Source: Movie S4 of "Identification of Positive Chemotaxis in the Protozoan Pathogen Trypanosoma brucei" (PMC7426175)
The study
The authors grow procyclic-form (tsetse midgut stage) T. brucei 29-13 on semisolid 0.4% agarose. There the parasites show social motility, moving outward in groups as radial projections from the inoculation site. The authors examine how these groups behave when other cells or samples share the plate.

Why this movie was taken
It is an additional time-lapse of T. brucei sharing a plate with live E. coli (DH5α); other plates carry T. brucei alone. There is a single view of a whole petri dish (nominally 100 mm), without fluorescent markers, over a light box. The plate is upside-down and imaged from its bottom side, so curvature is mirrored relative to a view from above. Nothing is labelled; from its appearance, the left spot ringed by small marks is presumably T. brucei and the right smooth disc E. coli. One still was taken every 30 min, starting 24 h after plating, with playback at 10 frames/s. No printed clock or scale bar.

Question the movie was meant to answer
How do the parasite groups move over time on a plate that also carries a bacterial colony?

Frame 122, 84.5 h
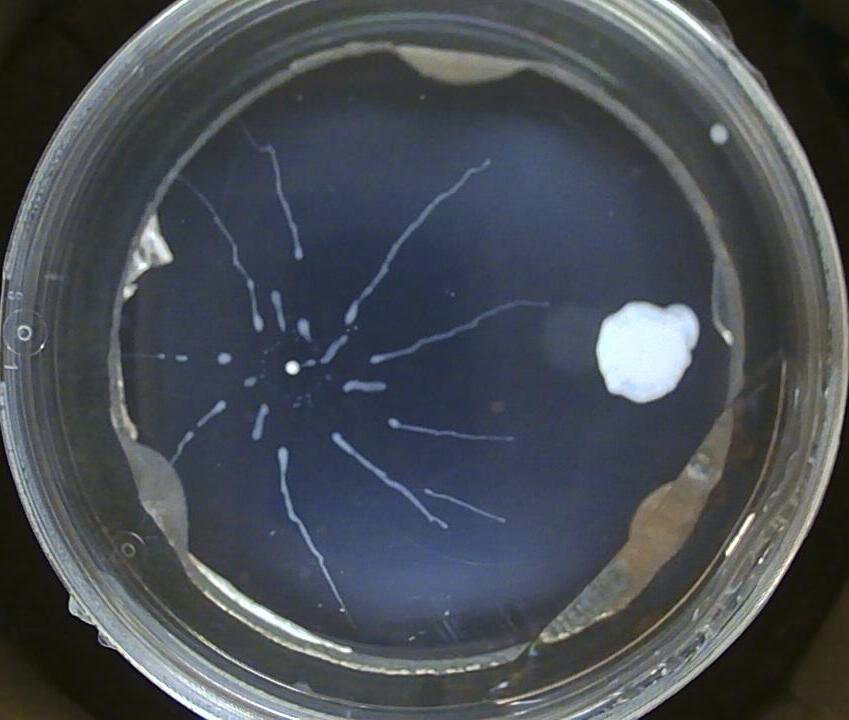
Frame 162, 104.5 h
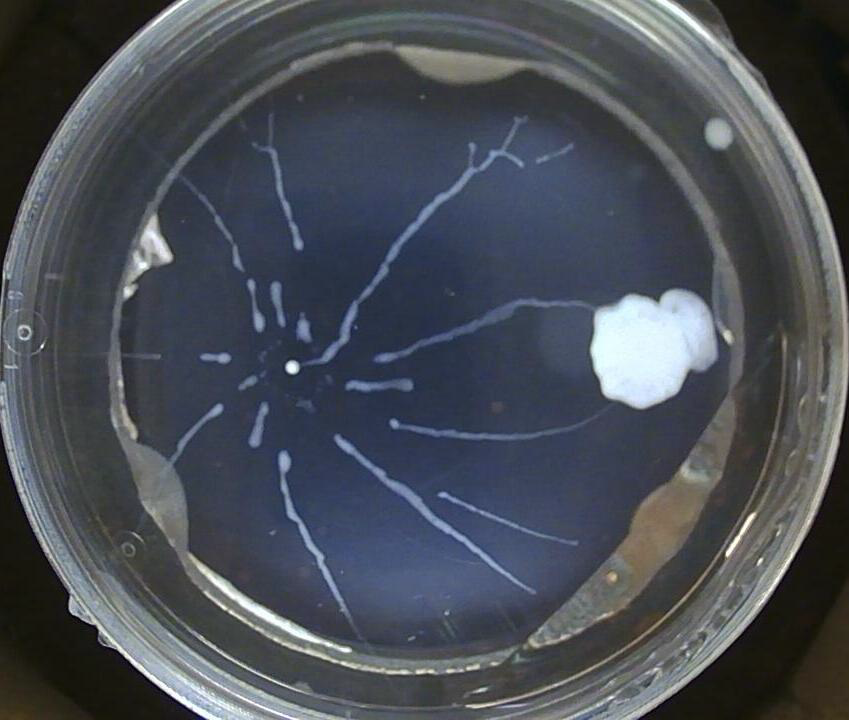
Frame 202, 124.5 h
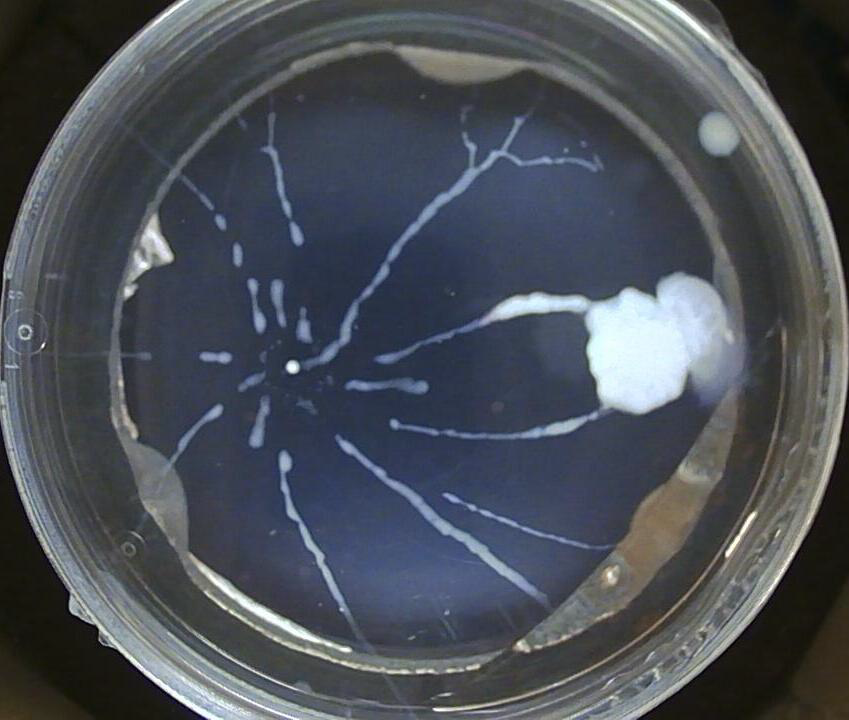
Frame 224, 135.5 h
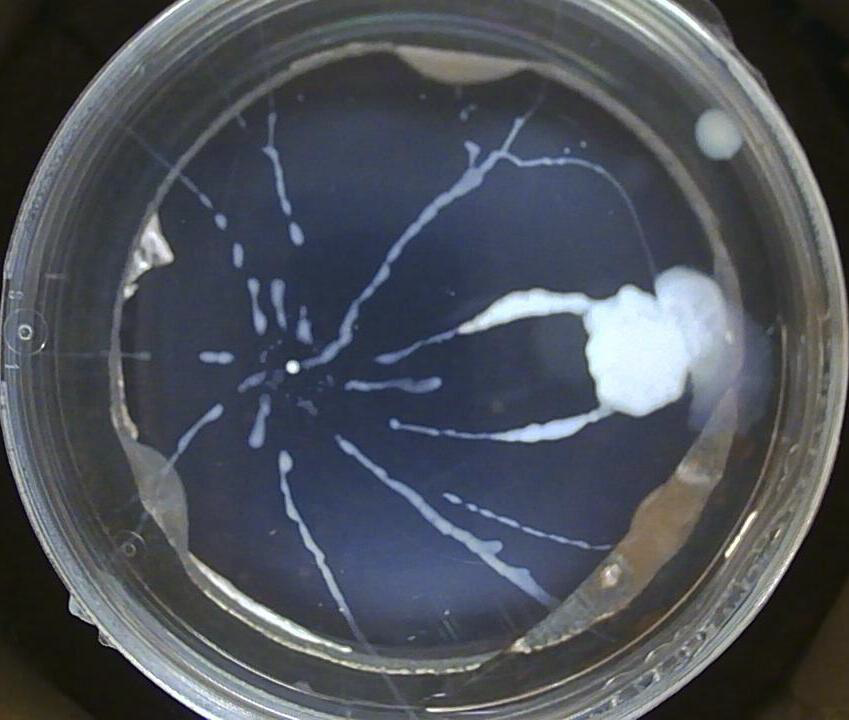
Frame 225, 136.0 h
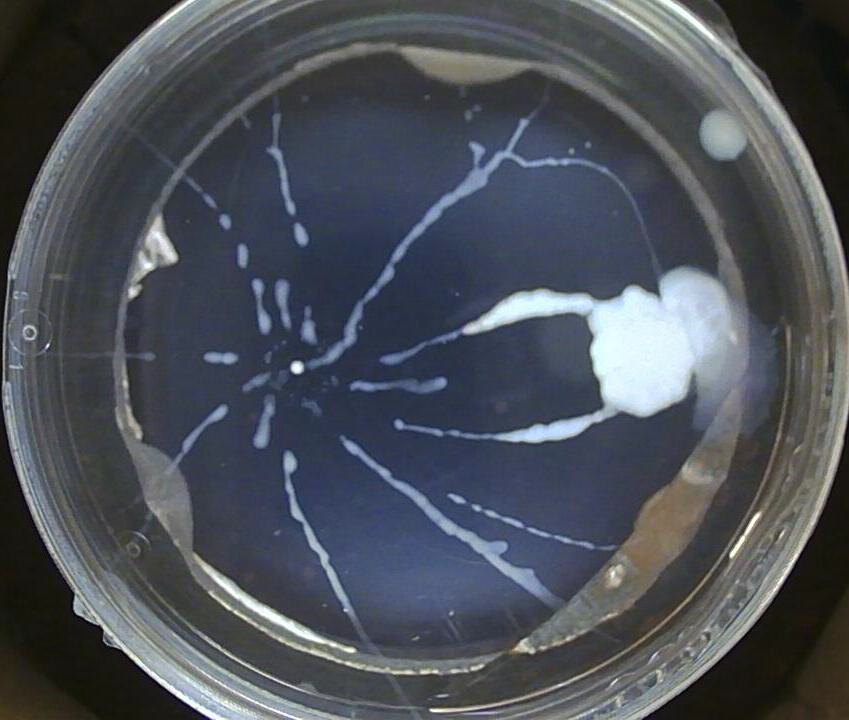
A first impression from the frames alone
Parasite groups turn toward bacteria from several directions, against their habitual bend, and speed up before contact. Frames: after even radiation to about 65 h, two columns curve into the colony from opposite sides by about 91 and 101 h. A third turns through nearly a right angle into the bulge by about 133.5 h, and later threads run to the upper band. Several of these turns oppose the usual one-handed curve, and tips rise from about 0.6-0.7 to 1-2.5 mm/h before touching. Inference: groups of parasites read a diffusible bacterial cue and steer and accelerate up it. Wetter gel, nutrient gradients or a pH gradient could contribute. One plate cannot separate these.

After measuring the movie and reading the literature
Parasite groups steer and speed toward bacteria
On a plate shared with E. coli, columns of trypanosomes bend toward the bacteria and speed up over the last several millimetres, which is the main result the source paper already reports and plots from this same movie.

The plates that would separate a chemical cue from wetter gel (a blank wet spot, matched pH) are not among these movies, so the cause of the speed rise stays untested.

Procyclic trypanosomes on soft agarose leave the inoculation site as columns. Here the upper column reaches the E. coli colony at about 89-91 h, the lower at about 98-101 h, and a side branch swings down into the bacterial bulge at 133-134 h. Later, thin threads leave the longest column for a parasite track that bacteria now fill. A 5 px jump of the plate at frame 225 was corrected.

Four of five hand-traced tracks turn clockwise toward bacteria; all seven traced columns on bacteria-free plates turn anticlockwise. The lower column bends the usual way and proves nothing alone. The usual bend is also weak on this plate: three columns heading elsewhere turn -1, +5 and +39 degrees.

Speed rises before contact in four of four tracks measured by kymograph: the two columns from about 0.7 to 1.1-1.2 mm/h, the two threads from about 0.5 to 2.6 mm/h. The side branch reaches about 3 mm/h by eye. Three of three columns on the same plate heading elsewhere show no rise. Against a strong reading, bacteria-free columns already run at 1.1-1.5 mm/h, so the two main columns end within the normal range; only the branch and threads exceed it. The upper column's last bin also falls, where its tip is hard to detect.

Movie S2, the other plate with bacteria, shows the same turning. There the rise is clear in one of the two columns I tracked, although the paper plots it for both. Movies S1 and S3, without bacteria, show no convergence.

All of this is the source paper's headline: turning, reversed curvature, action at a distance, attraction to bacteria on old tracks, and acceleration. Fig S3 plots the same three tracks of this movie, with fits in Table S1. Its assays show the steering cue is diffusible and needs growing bacteria, but they count arrivals, not speed. A later paper shows projections turning toward alkali, so pH is a candidate identity, untested here. What is left as new is speed against distance for two columns and two threads on one plate, which is only a lead. The finding is sound and already published.

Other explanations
1. pH taxis, E. coli making the medium locally alkaline: a possible identity of the cue, ~35%. For: NaOH reorients projections toward it (PMC8807625). Untested: no pH measured here.
2. Nutrient gradient, or bacteria removing the parasites' own repellent: ~20%; fits the need for growing bacteria; untested.
3. Wetter or softer gel near bacteria as the main cause of the speed rise: ~25% (steering: ~5%). For: late films and invading bacteria change the surface. Against steering: filter paper gives no attraction. Speed near an inert wet spot was never measured, so this rival stays open for acceleration.
4. Preferential growth: ~1%; 22.6 mm in 20.5 h against a ~24 h doubling time (paper).
5. Chance plus one-handed bend and spacing: ~3% for the whole pattern; could explain B or D3 alone, not the 4 clockwise tracks given 7 of 7 anticlockwise controls.
6. Imaging artefact: <1%; the jump at frame 225 follows contact by A, B and C and was corrected.

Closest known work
PMC7426175 (source paper, opened): same movie, same turns, same acceleration (Fig S3, Table S1); left over here is only speed plotted against distance rather than time, and speeds for two late threads.
PMC8807625 (opened by keyword, Nat Commun 2022): projections reorient toward alkali and away from acid through cAMP signalling; cites bacteria as attractants; no bacterial plates in the passages returned.
PMC2813273 (search abstract only, not opened): social motility and diversion of movement by external signals.

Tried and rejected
Fully automatic arrival-time paths gave false spikes, plateaus and turns where tracks beaded or crossed reflections; not used except where marked crude. The first kymograph thresholds failed for A and C, then were fixed; C was still too faint and was read by eye. Control tracking in a check started too late for some columns and was rerun earlier; S1 c4, S1 c5 and S3 c1 are still partly broken, so only their turns are counted. The top-right contaminant disc was not used as a control because it seems to lie at or outside the gel margin. The lower thread E could not be timed under diffuse growth.

